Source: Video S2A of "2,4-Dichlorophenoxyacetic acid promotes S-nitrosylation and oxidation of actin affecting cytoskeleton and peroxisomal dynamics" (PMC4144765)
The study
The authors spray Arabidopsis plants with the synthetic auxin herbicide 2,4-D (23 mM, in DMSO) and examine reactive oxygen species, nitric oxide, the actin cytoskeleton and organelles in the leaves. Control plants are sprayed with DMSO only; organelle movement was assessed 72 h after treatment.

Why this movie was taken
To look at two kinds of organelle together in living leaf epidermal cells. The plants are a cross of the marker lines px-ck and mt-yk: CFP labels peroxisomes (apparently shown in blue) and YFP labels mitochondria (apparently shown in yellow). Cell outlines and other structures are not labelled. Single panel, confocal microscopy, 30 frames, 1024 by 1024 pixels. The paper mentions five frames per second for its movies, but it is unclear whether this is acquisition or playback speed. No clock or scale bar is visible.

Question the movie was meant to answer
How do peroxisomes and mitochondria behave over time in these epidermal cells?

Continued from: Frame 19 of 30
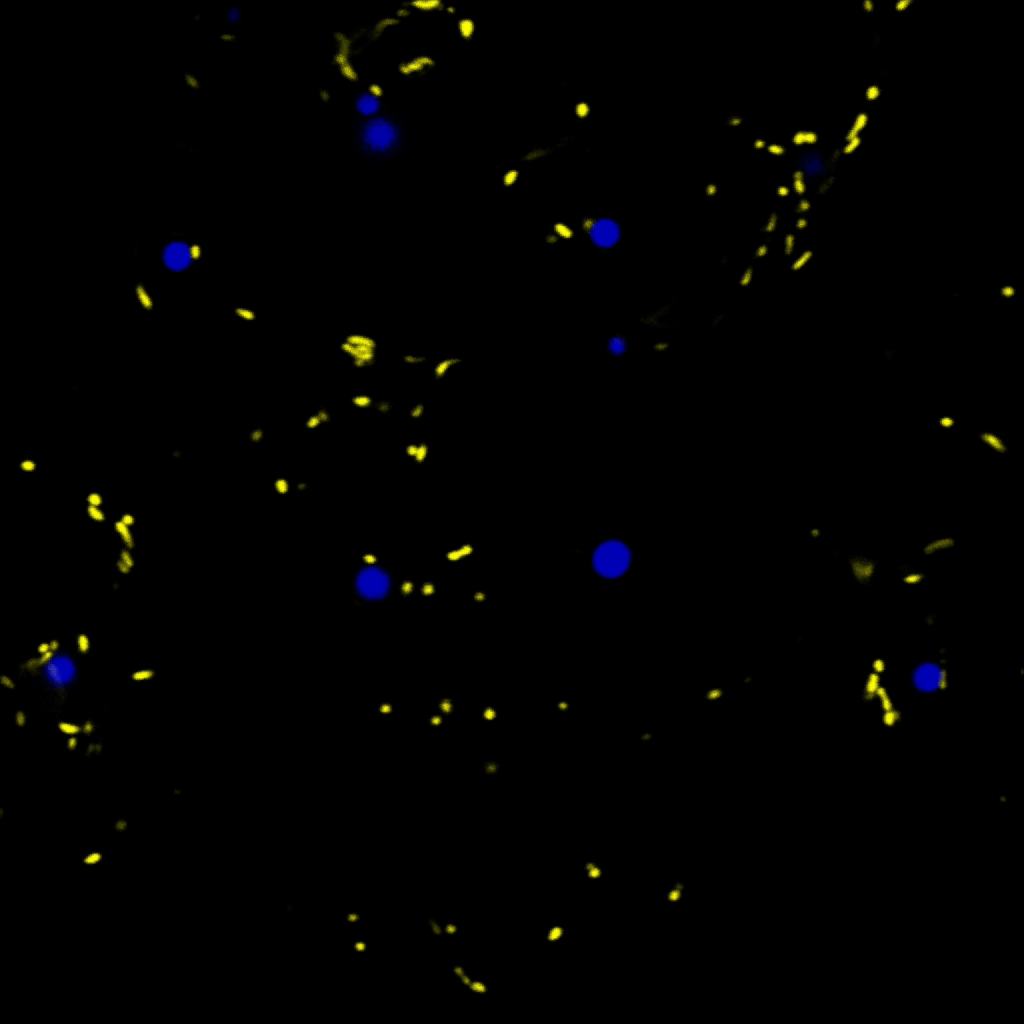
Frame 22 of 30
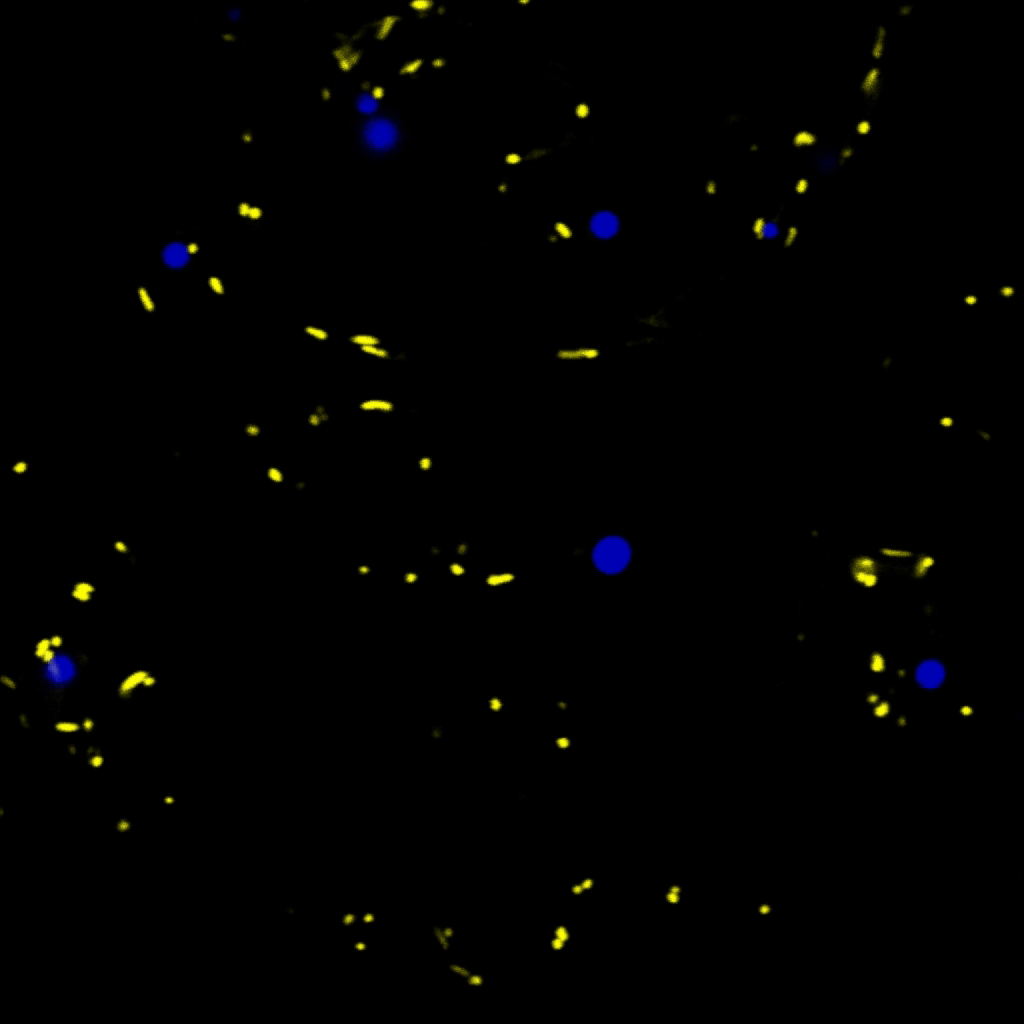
The cells now carry a peroxisome and mitochondria together along the arc. The small peroxisome that appeared near its base, if it is the same one, runs toward the faded upper-right peroxisome in three shortening steps, the first about five of its own diameters, with mitochondria beside it, and ends with one pressed against its side. That strengthens the case for a shared, probably actin-based track; these neighbours could be tethered or simply fellow travellers.

Farther left, the packed mitochondria give way within one frame to a single rod in their place, and a frame later a short string lines up beside that rod. Most of the pack therefore probably moved off or left focus; neither fusion nor its absence is shown. A mitochondrial group nearby stretches out and heads to the arc's base, apparently feeding the same route.

The large central peroxisome fades to a dim trace within one frame, then is lost, while its mitochondria and neighbouring peroxisome stay sharp. It had already been shrinking and softening, so it probably finished sinking out of focus by itself.

The left pair persists, as does a mitochondrion at the smaller of two almost still peroxisomes at upper left. The upper central peroxisome loses the partner it had kept for more than ten frames, and the lower-right one its passing neighbour, so contacts here last for very different times.

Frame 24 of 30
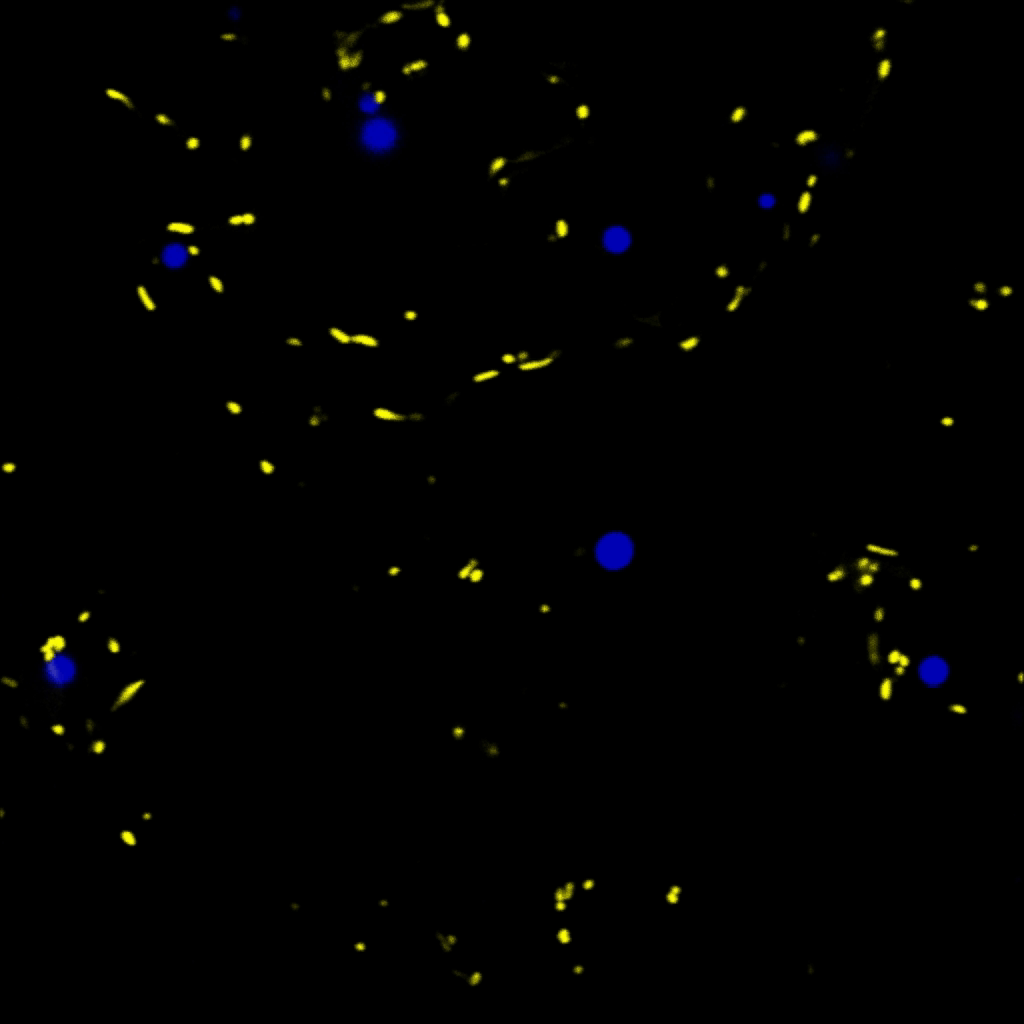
The cells keep loading the arc below the upper central peroxisome. The leading rod there advances within one frame, and a frame later mitochondria are strung from the base most of the way to the faded upper-right peroxisome. Several are stretched along the route, as transport would produce, although scan motion could lengthen them. One mitochondrion feeding the base apparently steps forward, then back, unless another replaced it, so traffic may not be strictly one-way.

The small peroxisome loses its pressed-on neighbour within one frame and slows, while mitochondria line up beside it along the arc. They were therefore probably fellow travellers rather than tethered, though sharing a track remains plausible.

The left pair persists even as a new string of mitochondria comes into view above it and a passing rod reaches the peroxisome's upper edge. The upper central peroxisome shifts away from a nearly stationary mitochondrion, showing independent movement. Near the lower-right peroxisome, mitochondria cluster closer without clear contact. The lost large central peroxisome has not returned; its neighbour barely moves.

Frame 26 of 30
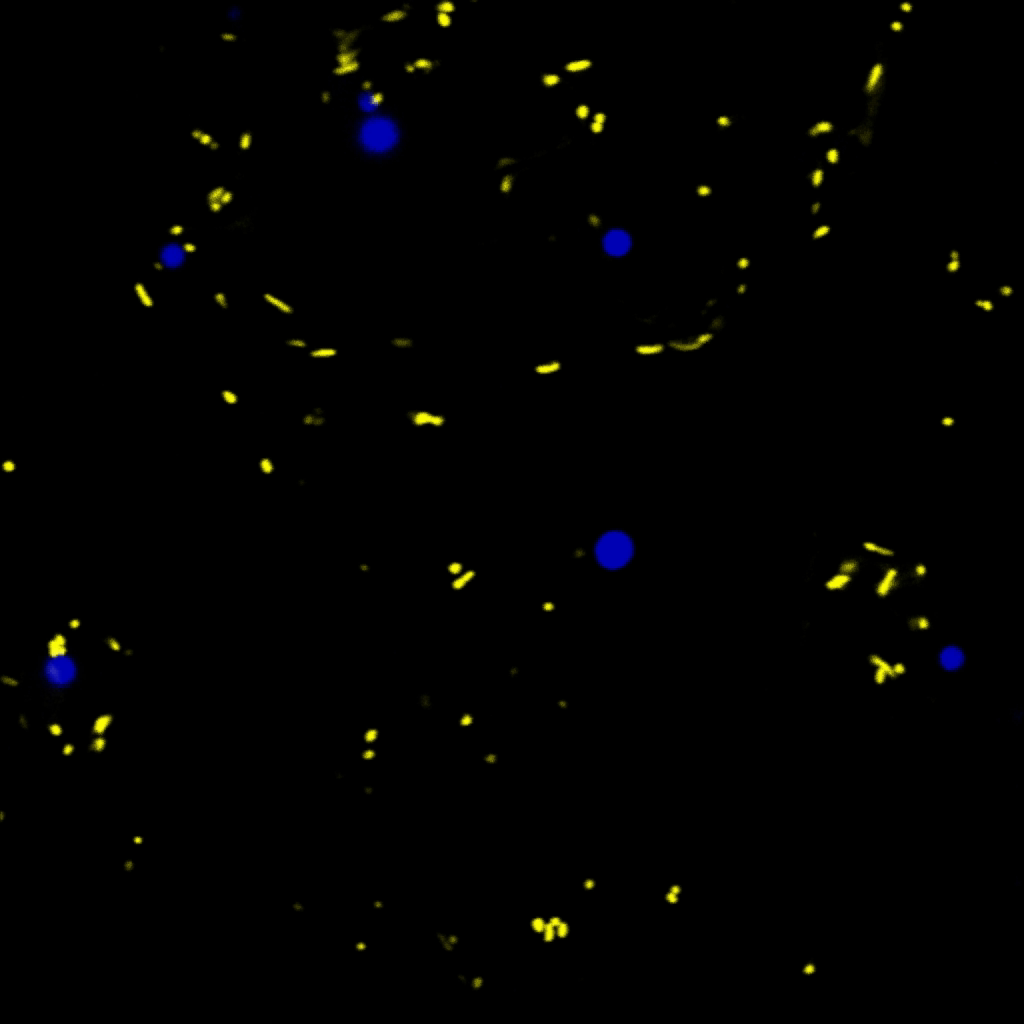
The cells keep streaming mitochondria along the arc and on past its far end. The file below the upper central peroxisome advances and bunches in one frame, then spreads, while another mitochondrion enters behind it. Beyond the faded upper-right peroxisome, mitochondria form a drawn-out string that separates into grains and a rod farther along, so this track is probably longer than the arc. The mitochondrion feeding the base steps forward, then stalls, so movement stays intermittent.

The small peroxisome vanishes within one frame, and the faded one is lost by the next; both probably left focus.

The lower-right peroxisome now travels, one longer step then a shorter one, away from the mitochondrial cluster. A mitochondrion touches its edge for one frame, another passing contact, while the left pair persists.

Far below the arc, a loose column of mitochondria packs beside a grain that hardly moves, with other neighbours static, suggesting local transport toward an anchored organelle rather than bulk flow.

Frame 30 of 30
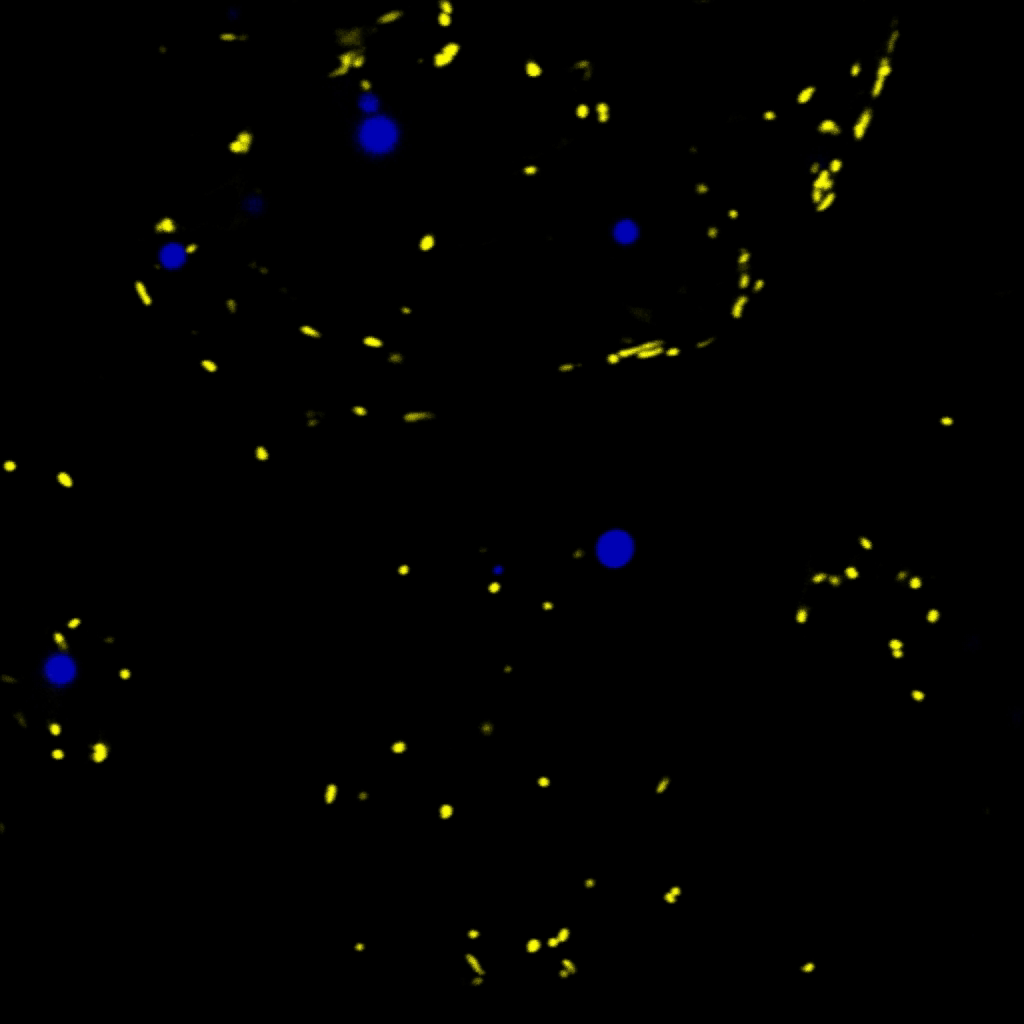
The cell now delivers a fresh mitochondrial batch onto the arc. The group feeding its base pays out a chain that is strung between the two within two frames, closes into a file in the next, and ends farther along the arc as several closely packed, elongated mitochondria. The feeding group is left much smaller, which supports the idea that it supplies this route, though single mitochondria cannot be followed across such steps. Another clump forms beyond the arc.

The lower-right peroxisome drifts slightly and fades over two frames, probably sinking. A dim peroxisome comes into view beside the left one and stays, faint and nearly still, probably just off the focal plane. The upper central one holds still, then steps without a mitochondrial partner. A tiny peroxisome appears near the remaining central one in the last frame, probably just grazing the focal plane. The packed group far below loosens, so its anchoring looks temporary.

The left pair still persists. Overall, mitochondria travel intermittently in batches on shared, probably actin-based routes, while many peroxisomes linger and their contacts with mitochondria last anything from one frame to the whole movie. This traffic fits an untreated cell but cannot by itself identify the treatment.

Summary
These leaf epidermal cells move mitochondria and peroxisomes selectively through cytoplasm probably confined around a large vacuole. In plant cells generally, myosin XI on actin powers this; neither is labelled here. With no clock, times are frame numbers.

Mitochondria travelled intermittently along an arc below the upper central peroxisome. A group climbed it and packed near the upper-right peroxisome by frame 10, crowded further by frame 13 and cleared by frame 15. Further batches followed through frame 30, some continuing beyond the arc.

Most peroxisomes lingered, but one advanced along this route by frame 7 and a smaller one, if correctly matched between frames, travelled it in frames 19–22. The large central peroxisome wobbled, shrank and softened from frame 17, faded at frame 20 and was gone by 21, probably by sinking out of focus, while its neighbour barely moved.

Peroxisome–mitochondrion contacts ranged from one frame to the whole movie (left peroxisome). Nearly stationary organelles beside moving ones rule out whole-leaf drift as the main cause.

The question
Partly answered. Mitochondria stay mostly separate and alternate pauses with batch transport on shared routes (frames 4–17, 22–30). Peroxisomes are generally less mobile: from one frame to the next, about three quarters have a peroxisome within less than half a mitochondrion's width of their old position, against just over two fifths for mitochondria. Some still use the same route (frames 7, 22). In tobacco epidermis the two average similar speeds (PMC13012880), so this difference may not be general. The lower-right peroxisome loses and regains neighbours (frames 9–17), whereas the upper central one keeps a partner in frames 6–18 and loses it by 22. A small upper-left peroxisome keeps a mitochondrion for most of the movie; the lower-left one nearly always has a mitochondrion against it, though not always on the same side.

Speeds cannot be given without scale and timing, movement in depth hides some tracks, and actin dependence is untested. The study's other double-marker movie is far stiller: about 95% of its mitochondria hold position between frames. If this is the DMSO control and that one 2,4-D, as their roles suggest, treatment slows both organelles. Neither movie is labelled, frame intervals could differ, and stress can also speed peroxisomes, as long cadmium exposure does (PMC7333514), so movement alone does not identify the treatment.

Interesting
1. The left peroxisome and its mitochondrion shift together throughout. This suggests a tether, perhaps aiding metabolite exchange; plant peroxisome tethers to other organelles were still unidentified in a 2020 review (PMC7333514). Moderate confidence: the mitochondrion's position on the edge changes after frame 1, so replacement is possible. Faster three-dimensional tracking, photoconversion of that mitochondrion, or pulling with optical tweezers could test it.

2. Mitochondria bunch, clear and bunch again near the end of the arc (frames 10–15, 30). A strand junction or narrowing may limit flow. I am confident of the bunching, but not of its cause. Imaging actin and mitochondria together, with latrunculin or myosin XI mutants, would help.

3. Two peroxisomes at upper left stay side by side, almost motionless, in every frame, although the lower one steadily sharpens, so it moves in depth or the focus drifts locally. The large one right of centre only creeps, whereas a smaller one runs along the arc. Large peroxisomes may be anchored, perhaps to unlabelled chloroplasts, which hold peroxisomes in optical-tweezer tests (PMC4809892); the unequal pair could instead be recent division products. Low confidence: few examples, and focus alters apparent size. Volumetric size–speed tracking with chloroplast and division markers could separate these.

